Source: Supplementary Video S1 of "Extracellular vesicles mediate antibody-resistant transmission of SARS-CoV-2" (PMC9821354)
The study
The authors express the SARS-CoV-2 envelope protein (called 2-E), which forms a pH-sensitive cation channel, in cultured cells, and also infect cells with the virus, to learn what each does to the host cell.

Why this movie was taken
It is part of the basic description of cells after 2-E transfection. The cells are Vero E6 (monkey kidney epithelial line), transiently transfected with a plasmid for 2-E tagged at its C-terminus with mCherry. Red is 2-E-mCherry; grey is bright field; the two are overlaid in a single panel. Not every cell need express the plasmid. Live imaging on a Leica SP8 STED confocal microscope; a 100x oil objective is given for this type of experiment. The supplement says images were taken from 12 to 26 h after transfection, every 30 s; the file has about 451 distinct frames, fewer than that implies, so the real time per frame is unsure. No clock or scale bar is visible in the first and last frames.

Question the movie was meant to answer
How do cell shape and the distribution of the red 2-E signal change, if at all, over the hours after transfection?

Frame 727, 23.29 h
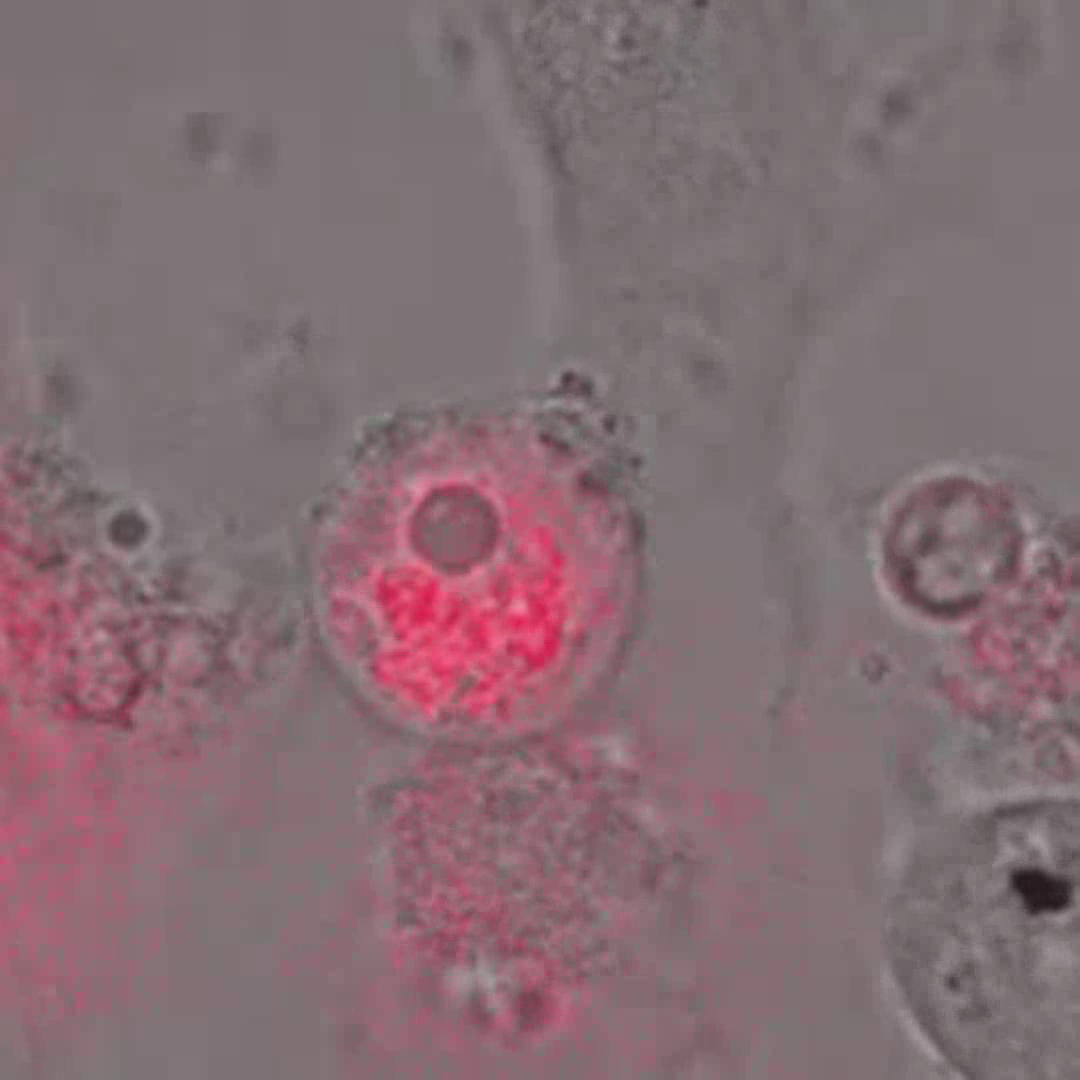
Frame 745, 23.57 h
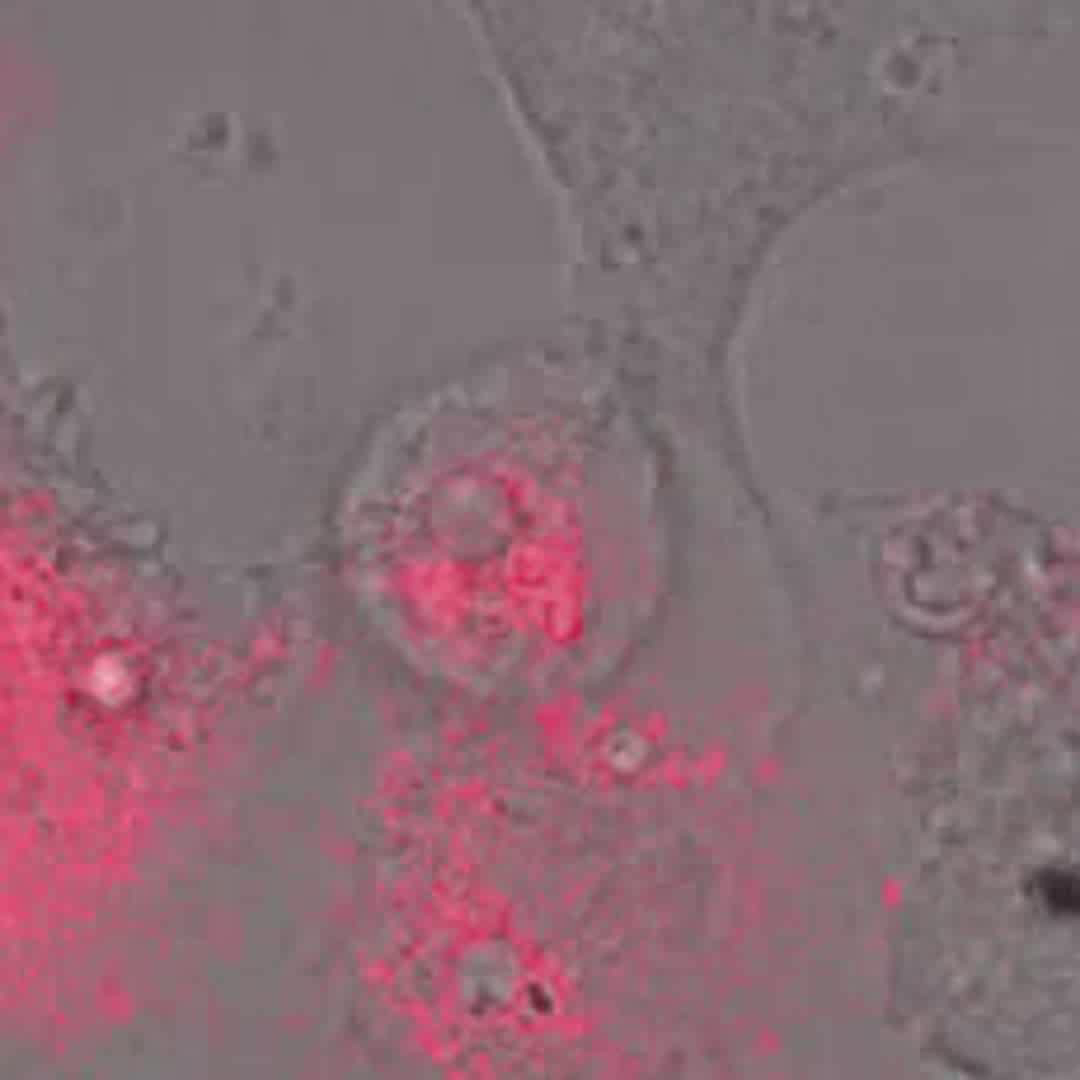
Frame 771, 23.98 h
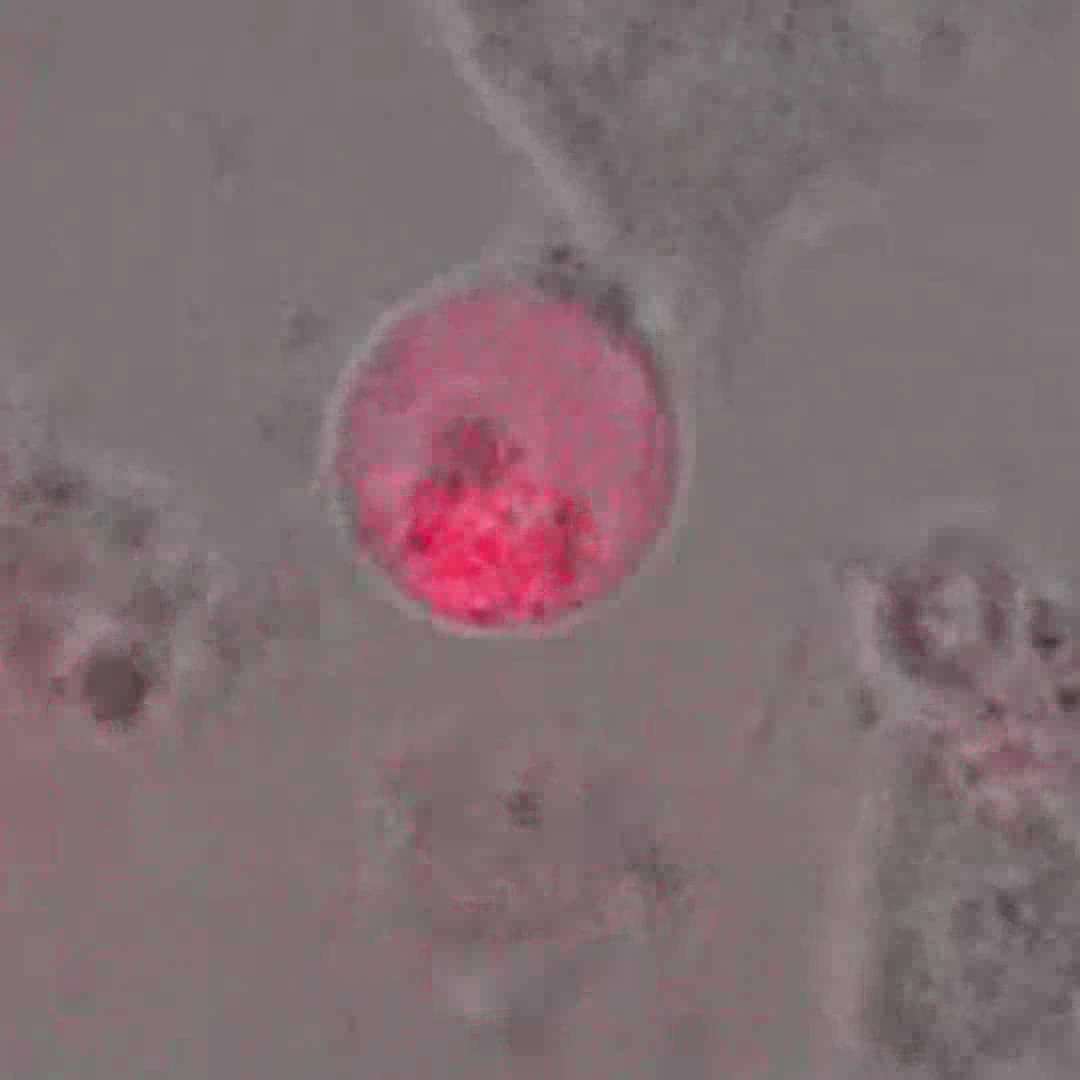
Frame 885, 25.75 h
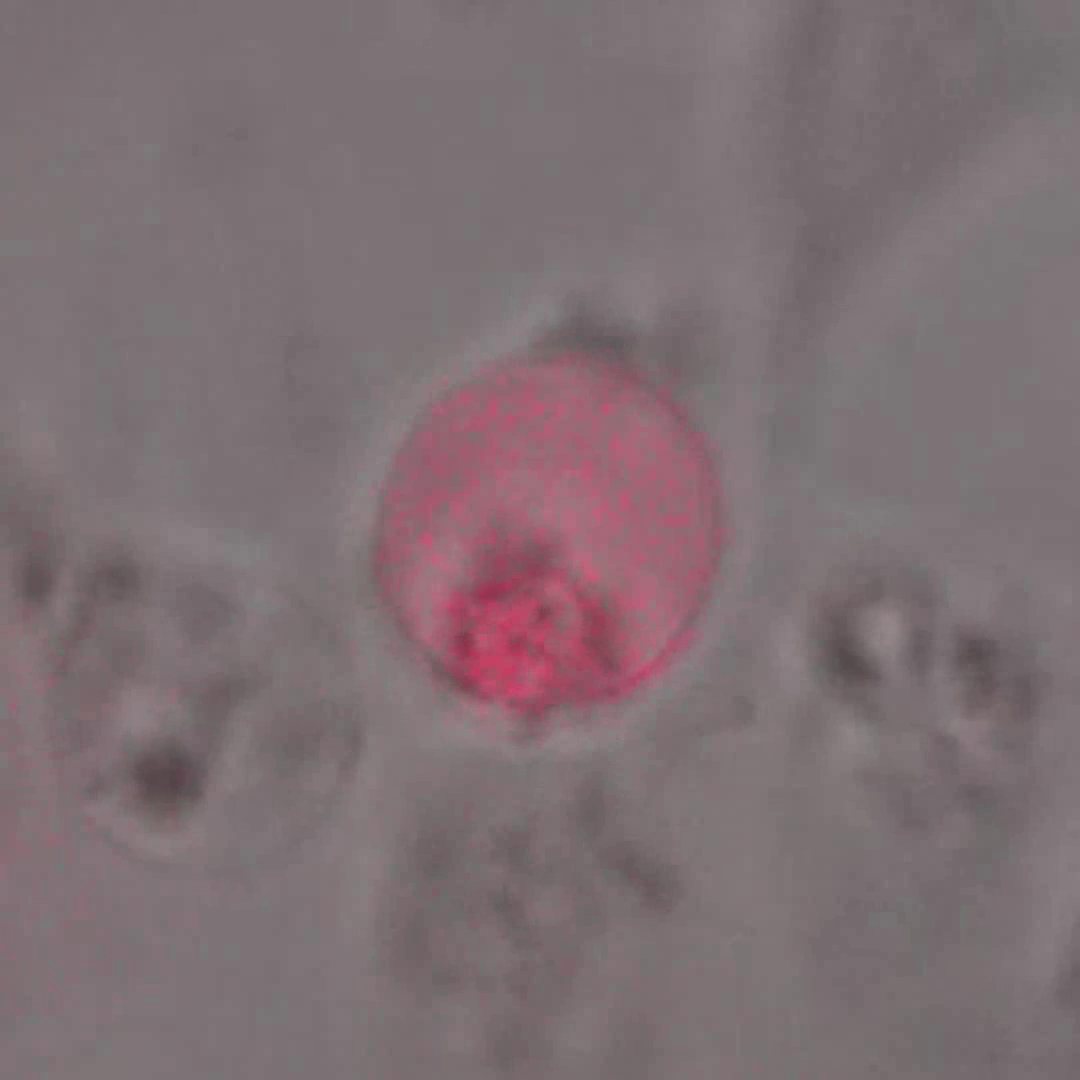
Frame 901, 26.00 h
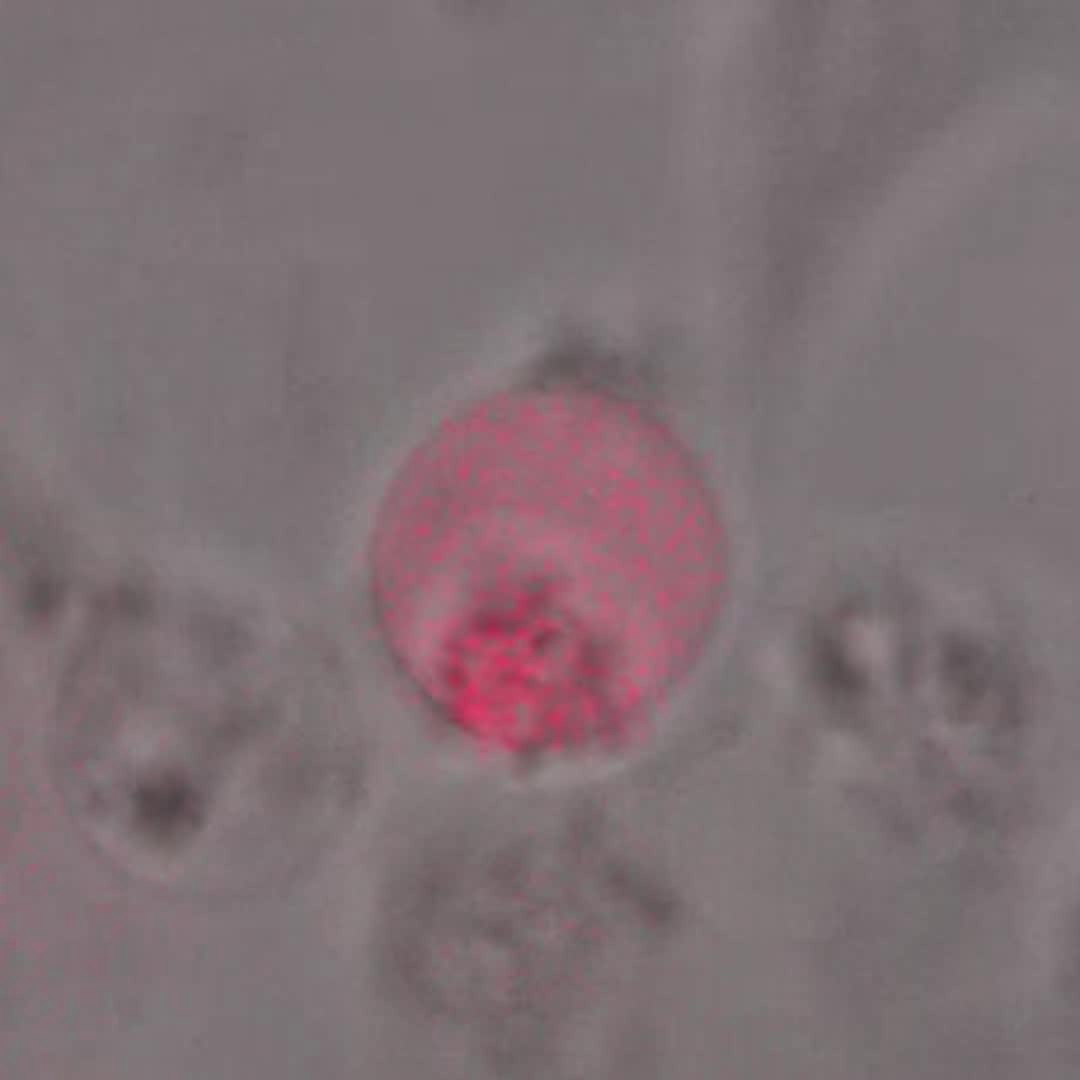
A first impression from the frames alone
An even mCherry signal fills organelle-poor cytoplasm but is reduced in the inner body, which could separate vacuole from nucleus and membrane 2-E from free mCherry. From 24.40 h the frames show smooth, texture-free signal across most of the cell, while the inner body remains darker. The detached-looking bleb was similarly even at 18.80 h. A protein confined to ER should look reticular or clumped unless its membranes are finely dispersed, so inference allows a cleaved, soluble mCherry fraction. Established knowledge: free mCherry is small enough to pass intact nuclear pores and gasdermin pores. If the signal is soluble, a dark inner body favours a vacuole or a strongly condensed or sealed nucleus, and retention to 26 h argues against large open plasma-membrane pores. If it is membrane-bound, neither conclusion follows. The inner body appears clearly smaller than the cell's earlier nucleus, yet no other nucleus is evident, so a condensed nucleus remains a strong alternative.

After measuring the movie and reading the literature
Smooth red balloon; dark spot is probably nucleus
One dying cell making a red-tagged viral protein swells into a smooth, faintly red balloon; the dark ball inside it is dark in the bright-field layer but measures no less red than the balloon around it, and stained cells in the same paper suggest that the ball is the shrunken nucleus.

The tests that would settle this are missing: a DNA dye on this cell, FRAP of the lumen, and a whole-lane mCherry blot. What follows concerns one cell.

Seen: the cell rounds up, sheds blebs and swells from about 140 to 175 px in radius. Organelles gather at one pole, leaving a pale lumen with weak red above background (45 versus 8; polar mass 148). That part is real. Smoothness is harder to prove: relative red texture in the lumen is no lower than in the adherent cell, red declines towards the rim, and frames after about 857 are out of focus. Bright-field texture is clearly low.

The claim that mCherry is reduced in the inner body is not confirmed against the lumen. Over 35 distinct frames the body averages 47.8 and the lumen 45.5; it is lower in only 9. It looks dark because the grey layer is dark. It does lack red compared with its halo, and in 3 of 3 earlier frames it was below the outer region by 5-24 units, so the method can find a deficit. Equal signal does not prove entry either: out-of-plane red could hide a deficit, and the paper's fluorescence-only A549 cell at 24 h has a nucleus darker than its lumen. The overlay therefore cannot carry the argument from exclusion to vacuole or sealed nucleus.

The paper's pictures point to a nucleus. Hoechst labels the equivalent body in 2 of 2 rounded or ballooned Vero E6 cells in Supplementary Fig. S2a and in red A549 cells in S3b. In this movie a nuclear outline gives way to a round body that darkens and looks smaller. I put a condensed nucleus at about 85%, inferred.

Whether the smooth red is free mCherry is untested and not favoured. The EV band at 35 kDa fits full-length fusion, and two red A549 cells at 12 h have black nuclei. The blot is cropped, and mCherry release from another fusion is known, so a soluble pool remains possible.

Smooth red blebs repeat in 2 of 2 other movies opened; the red ballooned cell repeats in 0 of 2. One unlabelled cell in S3 balloons with the same layout. Sudden red loss in S3 was rejected as a lysis control because a detached vesicle faded too. Total red in the S1 cell also falls somewhat, so retention says little about pores.

Supplementary Fig. S2a appears to print this very cell. The finding is already pictured, its vacuole reading is made unlikely, and its free-mCherry reading is untested. Figs 2-5 and Supplementary Figs S4 onward were not opened.

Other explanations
1. Soluble, cleaved mCherry fills the lumen (about 25-30%). For: smooth lumen in 1 cell and smooth blebs in 3 of 3 movies; mCherry is released from a lysosomal C-terminal fusion (PMC3931630). Against: black nuclei in red A549 cells, EV band at 35 kDa. Untested: FRAP, whole-lane blot.
2. Out-of-plane light from the polar mass (about 10% as the whole cause; likely contributes). For: gradient towards the mass; inner body equal to lumen although the paper's fluorescence-only A549 cell at 24 h has a nucleus darker than its even lumen. That panel means a true deficit in this cell could be hidden by out-of-plane red, so 'not reduced' is a statement about this overlay, not proof of entry. Against: broad plateau with a sharp outer edge.
3. Inner body is a vacuole (about 10%). For: round, rimmed, pale at first; vacuoles occur in S2 vesicles. Against: Hoechst panels, no other nucleus, internal dark spots, no red deficit against the lumen in 26 of 35 frames.
4. Retention to 26 h excludes large open pores: not supported. The outer level holds at 46-47 over 791-851, but total red falls, solubility is unknown, and focus varies. A possible positive control, red loss in S3 frames 151-161, failed: a detached vesicle fell from 78 to 20 in the same frames and partly recovered to 44, so the loss is global, not lysis.

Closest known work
Nearest: PMC9821354 (source, opened): same balloon, Hoechst-positive inner body, even blebs. Left as new: only the untested question of whether the even red is soluble tag.
PMC10611922 (opened, passages): pyroptotic macrophages release soluble proteins regardless of size while organelles and the nuclear marker H2B stay; similar organelle-retaining corpse, but GSDMD and no E protein.
PMC3931630 (opened, passages): mCherry released from a C-terminal NPC2 fusion; precedent for tag release, different protein and compartment.
PMC8190750 (opened, passages): earlier 2-E cell-death paper, balloon-like death; no tag-solubility test in passages read.
PMC11872775 (opened, passages): Strep-tagged E in the secretory pathway; warns a C-terminal tag may affect localisation; no ballooning.
PMC10112968 (abstract only): E accumulates in the ERGIC.

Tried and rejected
High-pass texture as a test of smoothness (not discriminating). Loss of red in S3 as a lysis control (global fading). Threshold segmentation of the cell (merged with neighbours in many frames; replaced by disk fitting). Judging the inner body as fluid or dense from its bright or dark tone: tone changes with focus, so not used.

